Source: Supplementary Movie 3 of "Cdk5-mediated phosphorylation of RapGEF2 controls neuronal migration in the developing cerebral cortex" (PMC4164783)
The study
The authors electroporate plasmids into the cortex of mouse embryos in utero, then examine neurons in fixed sections and living slices to test what RapGEF2, an activator of the small GTPase Rap1, does in migrating cortical neurons.

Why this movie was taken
It is the control for a live-imaging comparison with neurons carrying RapGEF2 shRNA. Embryos were electroporated at embryonic day 14 with empty pSUPER vector plus a GFP plasmid; at day 16 the brains were cut into 300 µm coronal slices and cultured. Green is GFP, which fills electroporated cells and shows cell bodies and processes. The single panel follows an example neuron in the intermediate zone, with other GFP-labelled cells around it. Confocal microscope, ×40 objective, one image every 15 min for 7 h (28 frames). No clock or scale bar is visible in the frames supplied, and the orientation of the slice is not labelled.

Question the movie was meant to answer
How do the processes, shape and position of a control neuron in the intermediate zone behave over several hours?

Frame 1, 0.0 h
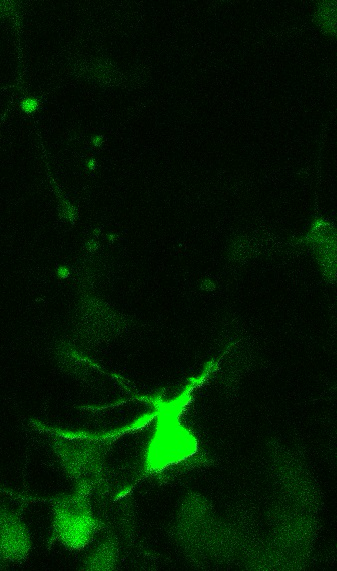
This is a young cortical neuron, born near the ventricle around electroporation at E14 and now in the intermediate zone, filled with GFP so that its soma and neurites are visible. From other work, neurons pausing here are multipolar: they extend and retract several processes through actin and microtubule remodelling, and typically specify an axon. They then consolidate one leading process, become bipolar and migrate along radial glia toward the cortical plate. Rap1 supports this transition, partly by maintaining N-cadherin at the surface, and RapGEF2 loads Rap1 with GTP. Carrying only empty vector, this cell should keep its own RapGEF2, so it shows the baseline for the knockdown: whether a neuron resolves its processes, changes shape and moves.

At the start the neuron is clearly multipolar but already asymmetric. Its soma tapers into a thick neck, from which a stout, irregular process ends in a fine tip, while a long curved neurite and thinner branches leave the same pole on the other side. A short segment beyond the opposite end of the soma may be a trailing neurite partly out of focus. The stout process is probably a candidate leading process, but one frame cannot show that, and without slice orientation I cannot say which way the pia lies. Dimmer labelled neighbours lie around it, many out of focus.

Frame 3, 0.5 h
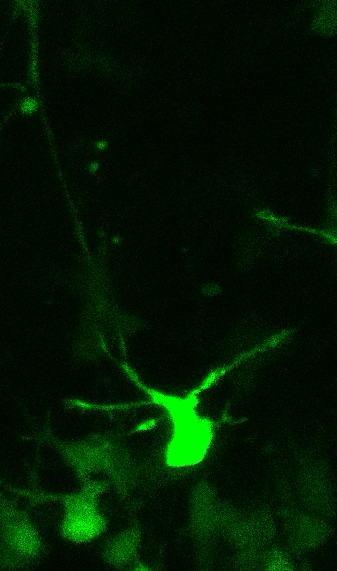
The neuron is in an active multipolar state, trading processes around its soma within minutes rather than settling on one leader. The stout process forks briefly at its tip, then resolves into a single, longer, smoother shaft, while a thin branch across the neck thickens, lengthens and forks in turn. A middle branch also strengthens, and fine twigs appear on the flank of the soma. Meanwhile the long curved neurite thins and then disappears apart from a spindle-shaped swelling near its base. It probably retracted, but leaving the focal plane could look the same.

The rear of the soma briefly draws into a point toward the former tail segment, then rounds up, which supports that segment having been this cell's own trailing neurite. Such speed fits local actin polymerisation and collapse, with microtubules perhaps stabilising the survivors. The soma shifts only slightly, partly along with its neighbours, so migration is not yet evident. A neighbour also extends a process into view, so remodelling is not unique to this cell.

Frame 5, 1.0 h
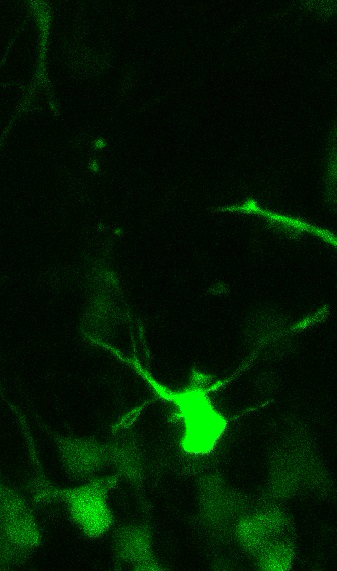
The neuron still has not committed to one leading process; dominance passes back and forth between the two main branches. The branch across the neck briefly becomes the thickest, sending fine parallel extensions far ahead, then slims within 15 min and spreads into three thin branches. The stout process first appears shorter, then reaches farther out, but its shaft thins while its tip stays swollen. Cytoplasm may be shifting into a growth-cone-like tip, though part of the shaft could be out of focus.

Secondary branches turn over just as quickly. The middle branch collapses to a twig before a short, looped branch appears nearby, a flank twig lengthens, and the neck bulges into a small, probably actin-rich, lamella-like protrusion. The former spindle becomes a stub joined to the soma, supporting retraction of the curved neurite. The soma's displacement only slightly exceeds that of its neighbours, so sustained migration remains unproven. Meanwhile, one neighbour's process advances and thickens, while another's long, thin process shortens to a forked end.

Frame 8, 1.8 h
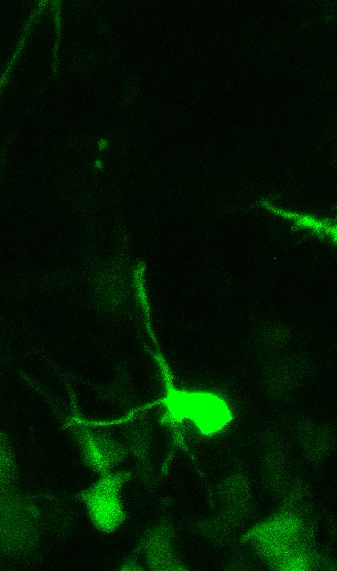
The neuron drops its first candidate for leader and builds up the rival branch, but stays multipolar. The stout process stretches farther for one frame on an ever-thinner shaft, is a stub with a faint distal remnant by 1.5 h, and is gone by 1.8 h. It probably retracted as its cytoskeletal support failed, though part may have left focus. My early guess that it was the future leading process now looks wrong.

The branch across the neck first probes far ahead: at 1.2 h what appears to be one of its thin offshoots reaches a long way out and bends into a swollen, growth-cone-like tip. That tip is gone from view by 1.5 h. By 1.8 h the branch is one thicker, blunt-tipped shaft instead, shorter than the probe but sturdier, perhaps because microtubules stabilise it. The looped middle branch becomes a long, forked neurite, while the neck lamella vanishes.

The soma's inner flank sends out a new process at 1.5 h, running close along the cell body to a fork with a bright swelling at its end, probably a growth-cone-like tip. By 1.8 h it is a set of thin forked twigs. The soma swings its bulk sideways with little net travel, so it is reshaping rather than migrating.

One neighbour's process withdraws while another's thickens, so this turnover is shared.

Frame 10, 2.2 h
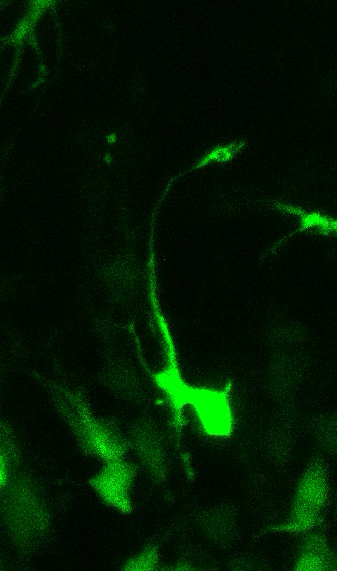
The neuron now puts most of its outgrowth into the branch favoured at 1.8 h, which more than doubles in length within half an hour. At 2.0 h its base is a bundle of parallel strands; by 2.2 h one thick proximal shaft dominates, thinning distally before it turns sharply into a swollen, growth-cone-like tip. Microtubules probably advance and bundle behind an actin-rich tip, though a neurite rising into focus could exaggerate the growth.

Its competitors weaken. The long forked neurite fades, then is gone from view, leaving a small remnant. An inner-flank twig briefly becomes a stout process with a long tail, then thins to fragments, while one slender branch survives beside the dominant shaft. This could be a leading process or a nascent axon; shape alone cannot tell.

Cytoplasm swells at the shaft's base while the rear of the soma turns angular and sprouts a short spike, but the cell body has not followed. Neighbours also branch and reshape.

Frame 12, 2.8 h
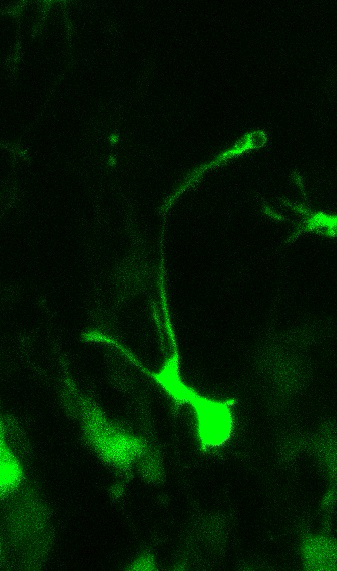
The neuron consolidates its dominant branch while keeping its options open, so it remains multipolar. By 2.5 h the growth-cone-like tip advances and sends a fine, probably actin-based probe ahead. By 2.8 h the probe has withdrawn, leaving a loop-shaped tip. The distal stretch thickens as the proximal shaft slims, perhaps because cytoplasm moves outward, though focus could contribute.

The slender side branch looks shorter at 2.5 h, then becomes a longer, splayed-tip rival, while a thin neurite runs beside the main shaft. Inner-flank processes shrink to a blunt lobe and then almost disappear, so outgrowth now concentrates at the branch-bearing pole.

A clearer neck now separates the soma from the swelling at that pole. In migrating neurons such a swelling often precedes nuclear movement, but this soma rounds up and shifts slightly backward. One blurred neighbour's rear lobe shrinks as its forward part persists, which could be somal translocation or overlapping cells leaving focus.

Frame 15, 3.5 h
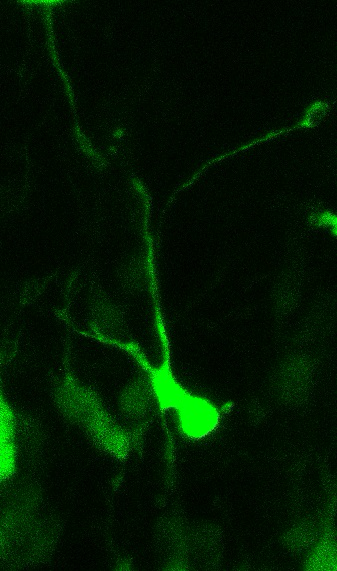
The neuron again changes which neurite gets its material, now favouring the thin one beside the main shaft. That neurite lengthens by 3.0 h, is already the thicker shaft by 3.2 h and grows farther by 3.5 h, so my view that the older branch was consolidating looks premature. The older branch still advances: its tip sharpens at 3.0 h, then reaches farther as a small loop, but its shaft thins and its proximal part nearly fades. It may be extending under tension or becoming axon-like, or its base may have left focus or joined the new shaft.

The side branch extends straight, then kinks and forks. A process sprouts again beside the neck, close to where the inner-flank process stood at 2.0 h before collapsing. It is a stub at 3.2 h and a long, fine neurite heading away from the other branches by 3.5 h. This part of the cell may favour outgrowth, and the neurite could be a nascent trailing process or axon.

The soma rounds and draws modestly closer to the swelling as the neck shortens and widens, perhaps early nuclear translocation. One neighbour extends a long process toward this neuron, without demonstrated contact, while another loses its branches from view.

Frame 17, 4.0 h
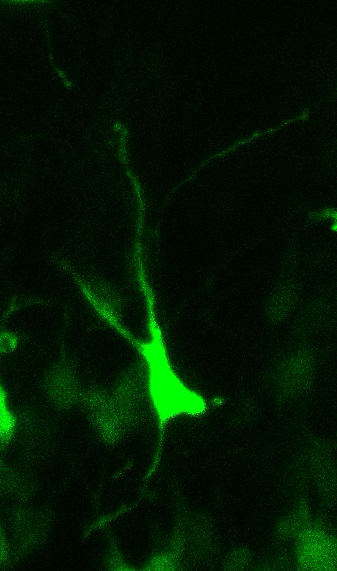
The neuron is now moving its cell body, and its polarity axis is becoming clearer. The rounded rear lobe shrinks as the swelling at the branch-bearing pole fills, and by 4.0 h the two have merged into a wedge in line with the main shaft. Neighbours on the side of its rear spike barely shift, whereas those on the other side drift part or nearly all of the same forward distance. The clearest movement of its own is therefore the sideways shift of the widest part of the body into line with the shaft, by about half a soma width more than the neighbours shift. It fits the nucleus being drawn into the swelling by microtubule motors and actomyosin behind it, though GFP hides the nucleus. The old rear spike stays behind as a small bead, perhaps on a thread too fine to see.

The favoured shaft lengthens and its base broadens, while the opposite process extends and appears to gain a bent distal segment, strengthening the case for a trailing process or axon. The older branch loses its loop and becomes thin and beaded, probably losing support. The side branch drops its twig and straightens, so the cell is not yet bipolar. The neighbour's approaching process withdraws from view.

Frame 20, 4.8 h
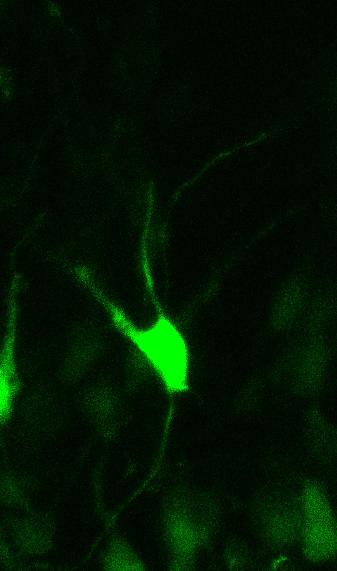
The neuron pulls its rear in and moves its soma forward, continuing the advance seen at 4.0 h. The old rear corner is absorbed by 4.2 h, and its spike shrinks to a small point. The soma has by then become an elongated body, which shortens into a compact teardrop and ends roughly a third of its length farther on, while some nearby landmarks barely shift. Actomyosin contraction at the rear and microtubule-based pulling on the hidden nucleus could both contribute.

The opposite process is now continuous from soma to bent distal segment, confirming they are one neurite. Its tip advances until 4.5 h, then is no longer clear; this thin, smooth form suggests a nascent axon.

Leadership is shifting again: the main shaft shortens and thins, whereas the side branch gains a broad base and a swelling, perhaps as cytoplasm enters it. My 4.0 h polarity axis was therefore provisional. The older branch fades distally, and a faint process appears beside the soma, of uncertain ownership. A neighbour replaces its looped processes with one straighter process.

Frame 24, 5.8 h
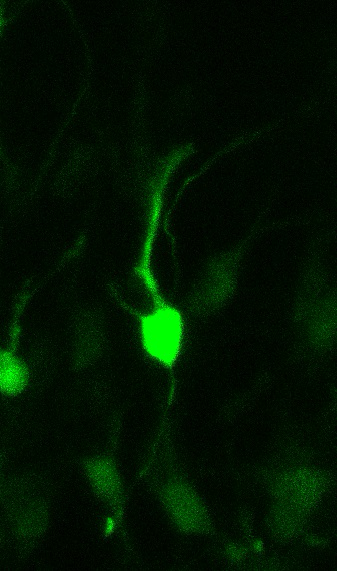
The neuron resolves its competition in favour of the main shaft and is approaching bipolar shape, so the side branch's gain at 4.8 h was temporary. The side branch keeps a swollen base until 5.2 h, then collapses to a thin thread by 5.8 h. The main shaft first shows a thin, straight tip far out at 5.0 h, which is lost from view by 5.2 h. It then swells distally and thickens along its length to a bent, blunt tip, longer than at 4.8 h. Cytoplasm is probably redirected as microtubules stabilise one process and the other loses support, though changing focus may add to the tip's shifts.

The soma pulls in its rear corner, briefly leaving a fine retraction fibre, and turns from an oblique wedge into a compact teardrop between main shaft and trailing process. Neighbours shift about as much, so this is realignment more than travel. The older branch now traces back to the soma's front beside the main shaft, and at 5.2 h can be followed farther out than at 4.0 h. It therefore persists as a long, slender, possibly axon-like neurite, and the cell is not strictly bipolar.

The faint process of uncertain ownership probably belongs to a neighbour, whose blurred soma now appears at its base.

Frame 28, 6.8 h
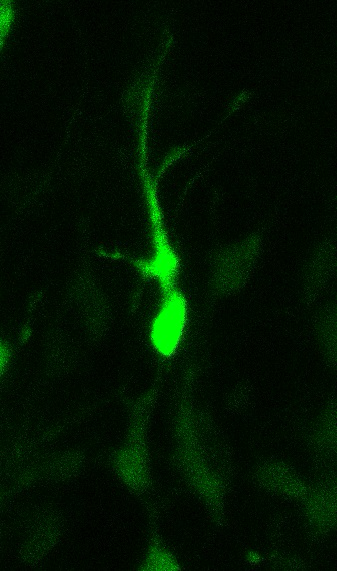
The neuron now has one branched leading process and is setting up what looks like another step of cell body movement. At 6.0 h the main shaft forks at its bend. By 6.2 h the new straight arm overtakes the bent one, and it reaches farthest by 6.8 h, its growth-cone-like tip narrowing to a fine point. The former tip thins into a side arm, then extends a thread ending in a small swelling. In other migrating neurons such tip branching and selection helps steer.

A kink near the shaft's base fills into a bright swelling, while the soma narrows into an oval behind a constriction. This resembles the dilation that preceded the 4.0 h advance and, in other work, holds the centrosome. The soma has barely moved relative to its neighbours, so the nucleus has probably not followed yet.

The soma's side branch withdraws, but the swelling sprouts another, which forks and then simplifies. The older slender neurite fades to a remnant. The trailing process, clear at 6.2 h, is almost lost by 6.8 h, through retraction or loss of focus.

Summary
A migrating cortical neuron must convert several competing neurites into one leading process, then pull its soma after it. Actin drives neurite exploration, microtubules probably stabilise winners, and Rap1 supports the transition in other work; GFP shows only the resulting shape.

This neuron began multipolar. Its stout first process was gone by 1.8 h, as a rival branch grew to a long, loop-tipped neurite by 2.8 h. From 3.2 h that branch thinned while a neighbouring neurite became the main shaft. An inner-flank process heading away from the other branches formed and collapsed at 1.5–2.8 h; another sprouted nearby at 3.2–3.5 h and was continuous with the soma by 4.8 h. The rounded soma moved into the swelling ahead of it by 4.0 h and continued forward to 4.8 h. A side branch briefly thickened, then collapsed by 5.8 h, leaving the main shaft dominant. By 6.8 h the shaft had forked, and an oval soma lay behind a new swelling. Neighbours also remodelled.

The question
The movie answers clearly for processes and shape, and partly for position. This control neuron replaced its neurites repeatedly over 15–30 min intervals and changed from multipolar (0.0–5.2 h) to a near-bipolar form with one branched leading process (5.8–6.8 h). It was not strictly bipolar, because a side branch remained on the swelling and the trailing process was nearly lost from view. The soma's main advance came between 3.5 and 4.8 h and was roughly one soma width beyond the drift of its surroundings; before and after, it moved little more than its neighbours. Uneven neighbour drift, focus changes and the missing scale prevent a speed. It moved away from where labelled cells were densest. In the wider control movie labelled cells thin out toward the pia, so the direction is probably pial, though this slice is not labelled. One control cell cannot show what RapGEF2 does; the companion knockdown neuron is described as also extending and retracting processes but never forming a radial leader, so the comparison rests on stabilising one process rather than on turnover itself.

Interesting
First, dominance passed between neurites several times, and gains often coincided with a rival's thinning. Neurites may compete for limited microtubules or membrane. The turnover is clear, but competition is a guess. Severing one neurite by laser while imaging EB3 comets would test whether its rivals then grow.

Second, a swelling formed ahead of the soma by 2.0–2.2 h, well over an hour before the 4.0 h advance and while the cell was still multipolar, and another formed by 6.8 h. Nucleus-pulling machinery may operate before bipolarity is complete. I am moderately sure of the first sequence; the second had no visible outcome. Imaging labelled centrosomes and nuclei, with and without myosin II inhibition, would test this.

Third, the opposite process sprouted beside the neck but later left the soma's rear, before one leader had won. The soma may have moved past its base, making it an early trailing axon; in other work axons start during the multipolar stage from a process pointing toward the ventricle or horizontally (PMC4231986). Its identity is uncertain, and the long, slender older branch is another candidate. Volumetric imaging followed by axonal marker staining, such as TAG-1, would test both ideas.

